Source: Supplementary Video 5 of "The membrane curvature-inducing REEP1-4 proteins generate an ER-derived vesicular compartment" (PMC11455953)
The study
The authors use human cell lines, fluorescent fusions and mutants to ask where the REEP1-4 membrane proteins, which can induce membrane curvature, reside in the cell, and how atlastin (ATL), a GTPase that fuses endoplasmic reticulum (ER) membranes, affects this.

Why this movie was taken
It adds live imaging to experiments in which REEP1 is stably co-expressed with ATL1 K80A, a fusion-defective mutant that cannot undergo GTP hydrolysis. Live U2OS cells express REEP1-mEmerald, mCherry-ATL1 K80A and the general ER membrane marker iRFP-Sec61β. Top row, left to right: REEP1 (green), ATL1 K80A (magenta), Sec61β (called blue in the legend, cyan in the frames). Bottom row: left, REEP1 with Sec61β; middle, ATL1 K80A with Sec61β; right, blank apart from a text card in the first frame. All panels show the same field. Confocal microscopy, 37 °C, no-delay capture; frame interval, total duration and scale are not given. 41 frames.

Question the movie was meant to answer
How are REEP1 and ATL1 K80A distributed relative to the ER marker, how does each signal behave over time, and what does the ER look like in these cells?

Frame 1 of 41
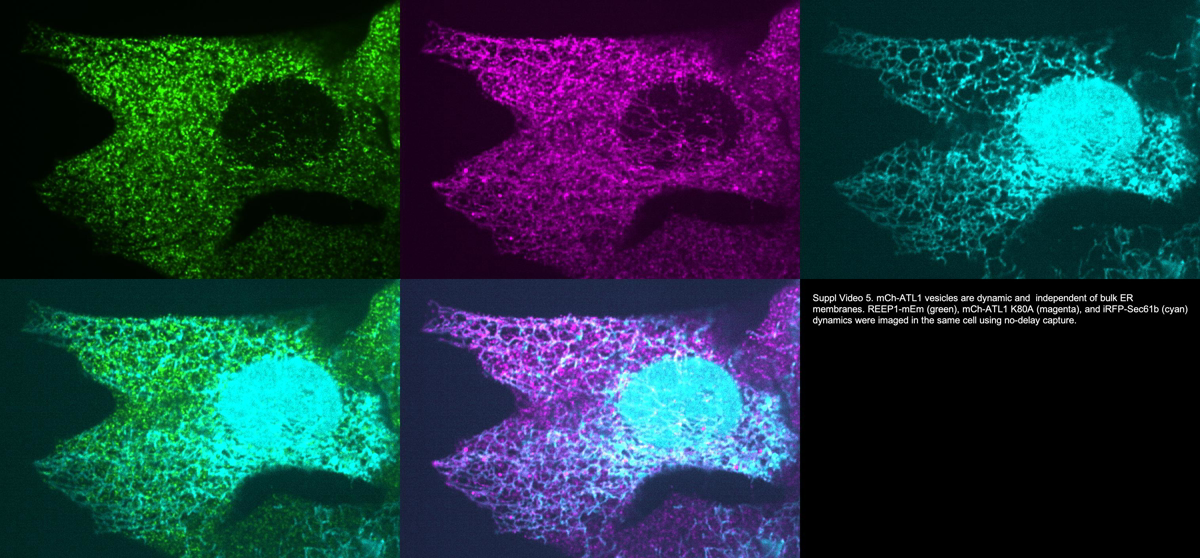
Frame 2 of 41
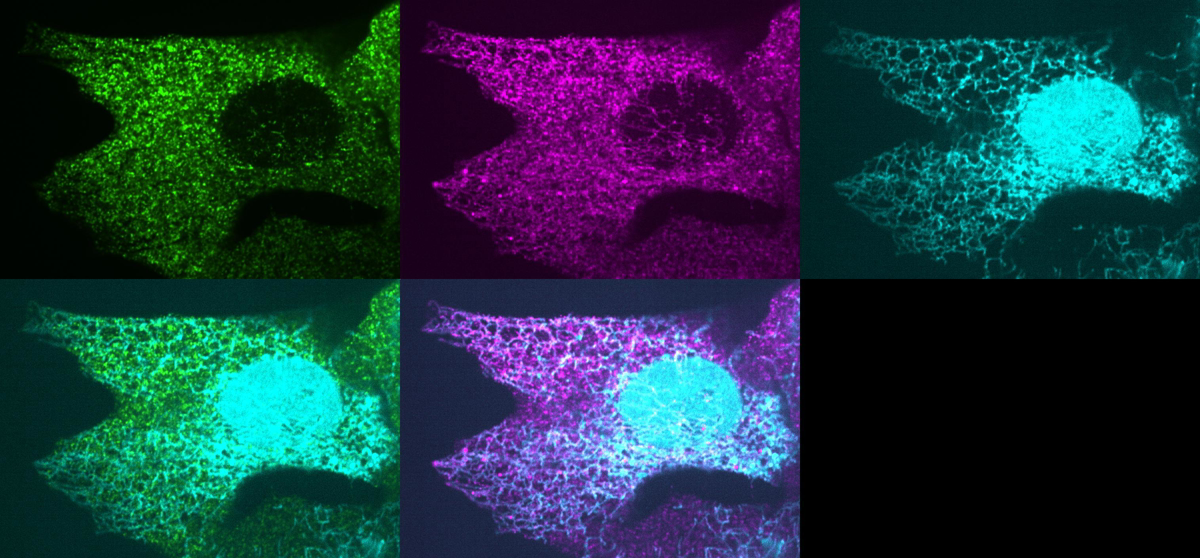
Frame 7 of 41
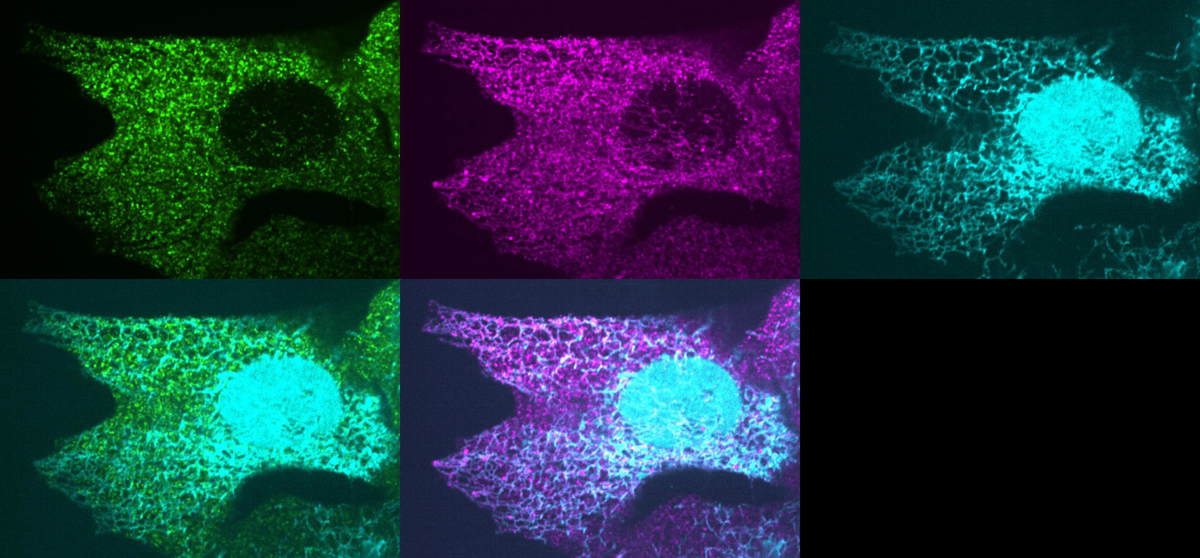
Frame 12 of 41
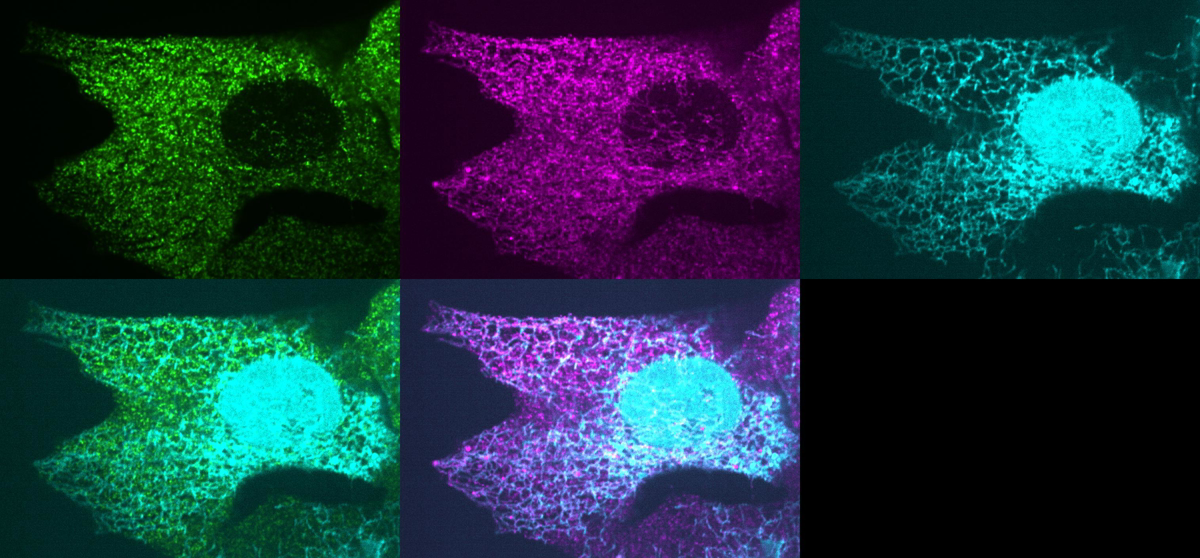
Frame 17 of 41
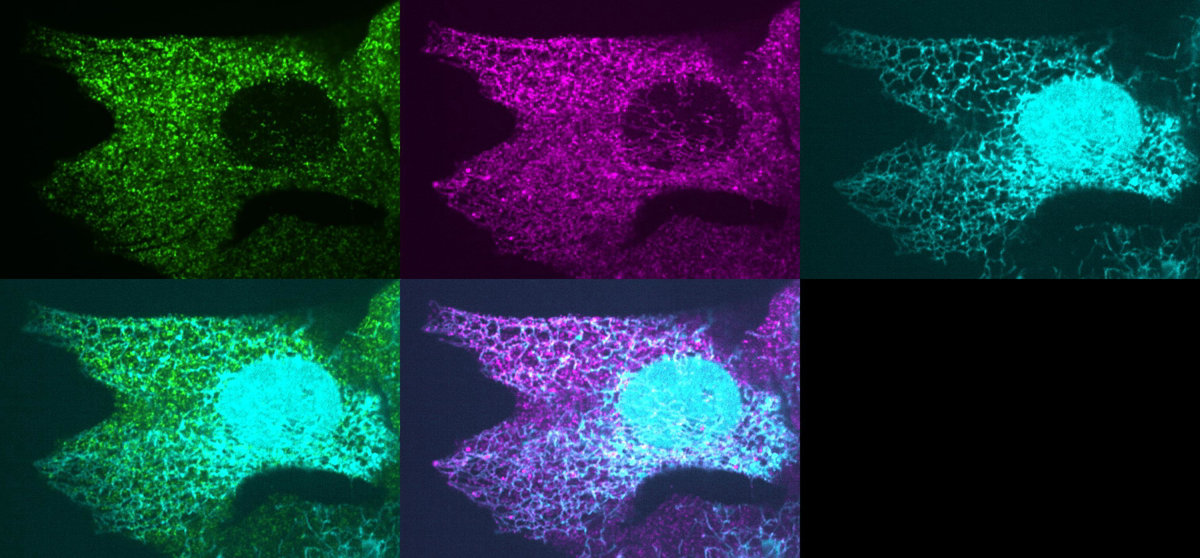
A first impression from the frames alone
Vesicle composition is mixed: many puncta appear to carry both proteins, others only one. Seen in the notes' measurements: REEP1 and ATL1 K80A patterns match within a frame (about 0.33 in the upper lobe) and lose much of that match one frame later, as expected of shared moving carriers, yet some structures show only one protein. No panel overlays the pair, so the movie does not display this directly. Inference: the mutant may enter REEP1 vesicles because it cannot complete fusion with the ER, leaving vesicles stalled outside; single-protein puncta may be different vesicle types or different ages. The summary notes that REEP1 is punctate without the mutant too, so the mutant is not required for the vesicles.

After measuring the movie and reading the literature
Two ER proteins share moving vesicles; mixture unproven
In one movie, REEP1 and the fusion-dead atlastin mutant travel together on fast-moving specks, as the paper already reports, but whether a real fraction of specks carries only one of the two cannot be settled from these images.

What cannot be tested comes first: no movie offers simultaneous exposure, live single labels, wild-type atlastin or a fusion readout. The evidence is one movie, with one main cell and two neighbour regions.

REEP1 and fusion-defective ATL1 K80A share moving carriers. With the static pattern removed, their images match in 5 of 5 cell regions (0.22-0.34 against about zero for shifted images) and the match fades within three frames. Puncta matching beats the null in 40/40, 40/40 and 37/40 frames, and simulated independent vesicles fail to reproduce it in 3 of 3 regions. The ER is not the link: REEP1 is anticorrelated with Sec61b in the cytoplasm, and regressing Sec61b out strengthens the match. ATL1 K80A also has an ER pool, as the paper marks.

REEP1 matches the previous ATL frame better than the next in 4 of 4 regions (31-36 of 38 frame pairs), so ATL was exposed about a third of a frame later, as one camera with separate lasers predicts. This does not exclude leakage during the red exposure; fixed REEP1 cells without ATL look black in the mCherry panel of Supplementary Fig. 10c,d (4 of 4 arrows).

That some puncta carry only one protein is not established. In the upper lobe 30% of REEP1 puncta have an ATL partner, yet only 29% are re-found in REEP1 itself one frame later, so absence of a partner is poor evidence. I first favoured nearly complete sharing. A better-matched simulation went partly against this: the upper lobe suggests about 40-80% sharing, the lower lobe 40-60%, and the neighbour anything from 30% to 100% depending on the measure. No fraction fits all measures. In the lower lobe a persistence test disfavours complete sharing (0.100 against -0.011, sd 0.041), but that test is weak. Substantial sharing is shown; the size, or existence, of a single-protein class is open, and a variable ratio would look the same.

The cause, vesicles stalled because the mutant cannot complete fusion, is untested here. It is the authors' model, from fixed-cell comparisons of wild-type and mutant atlastin and of REEP1 and REEP5. The paper reports the colocalization, overlays the pair in Fig 6f and Supplementary Fig 10b, quantifies it in 145 cells, and says many vesicles may lack ATL when REEP1-4 is boosted. Searches found no other report of the pair on vesicles. What is new is only a live co-movement measurement; the finding is essentially in the source paper.

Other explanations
1. Mixed vesicle types, under 50% shared. For: lower-lobe persistence and puncta matching (about 0.4-0.5), neighbour matching (0.3-0.4); green and magenta off-ER puncta in my overlay. Against: correlations suggest 0.6-1.0; the unequal off-ER matching (0.20 vs 0.43) also appears when all vesicles are shared. About 0.3.
2. All vesicles carry both, unmatched puncta wholly technical. For: self-rematching equally poor; upper-lobe simulation; lagged fit near 1. Against: lower lobe in a check. About 0.2.
3. Continuously variable ratio rather than classes. Not tested; would also give a reduced match. Cannot be separated from 1.
4. Bleed-through. The lag asymmetry excludes simultaneous-exposure leakage only; leakage during the red exposure would carry the same delay. Against it, fixed cells only: in Supp Fig 10c,d the arrowed REEP1 cells without ATL look black in the mCherry panel, 4 of 4 arrows, at display scaling; REEP1-mEm with mScarlet-Sec61b has mean r about 0.16 by eye, n=131. About 0.05 as main cause. Videos 1-2 show symmetric zero-lag spikes (0.17-0.24), consistent with codec or bleed, so they do not clear it.
5. Shared ER pattern. Against: REEP1 anticorrelated with Sec61b in cytoplasm, and match rises to 0.47 with ER regressed out. Under 0.03.

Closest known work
PMC11455953 (source; opened) is nearest: same proteins, same colocalization, same stalled-fusion model and the same caveat that vesicles may lack ATL. Left over: only a live co-movement measurement and a rough, unsettled bound on the shared fraction. PMC5327485 (opened, passages): ATL1 K80A overexpression alters ER shape in COS-7; passages read describe no REEP1 vesicles. PMC7835363 (opened, passages): purified Yop1 forms small vesicles and lipoprotein particles in vitro; no ATL cargo sharing in passages read. PMC5562884 (opened, passages): Sey1p liposomes tether with only a small fraction fusing; in vitro. PMC10659188 (not opened; abstract only): yeast REEP1-4 ortholog in ER-phagy.

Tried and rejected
Went against my first reading: a better-matched simulation did not support 'nearly all shared' outside the upper lobe, so that claim is withdrawn. The persistence test is weak: run-to-run sd is 0.03-0.09 and it does not rise steadily as sharing falls (lower: 0.122 at 30%, 0.071 at 0%). Bleed control from Videos 1-2: unusable, one compressed overlay with symmetric zero-lag spike. The empty background also shows a weak cross-correlation of 0.133 (sem 0.03, shifted null -0.01 +/- 0.02) and one-frame self-correlation of 0.27-0.31, against me; its amplitude is only 0.8-3.5 grey levels against about 26 in the cell, too small to explain the cell signal. Simple normalisation by one-frame autocorrelation exceeds 1. The a check fit has sizeable residuals (0.18-1.09) and crashed at 0% sharing; the 0% case was run separately in a check. Over the nucleus REEP1 and Sec61b correlate slightly positively (0.13).

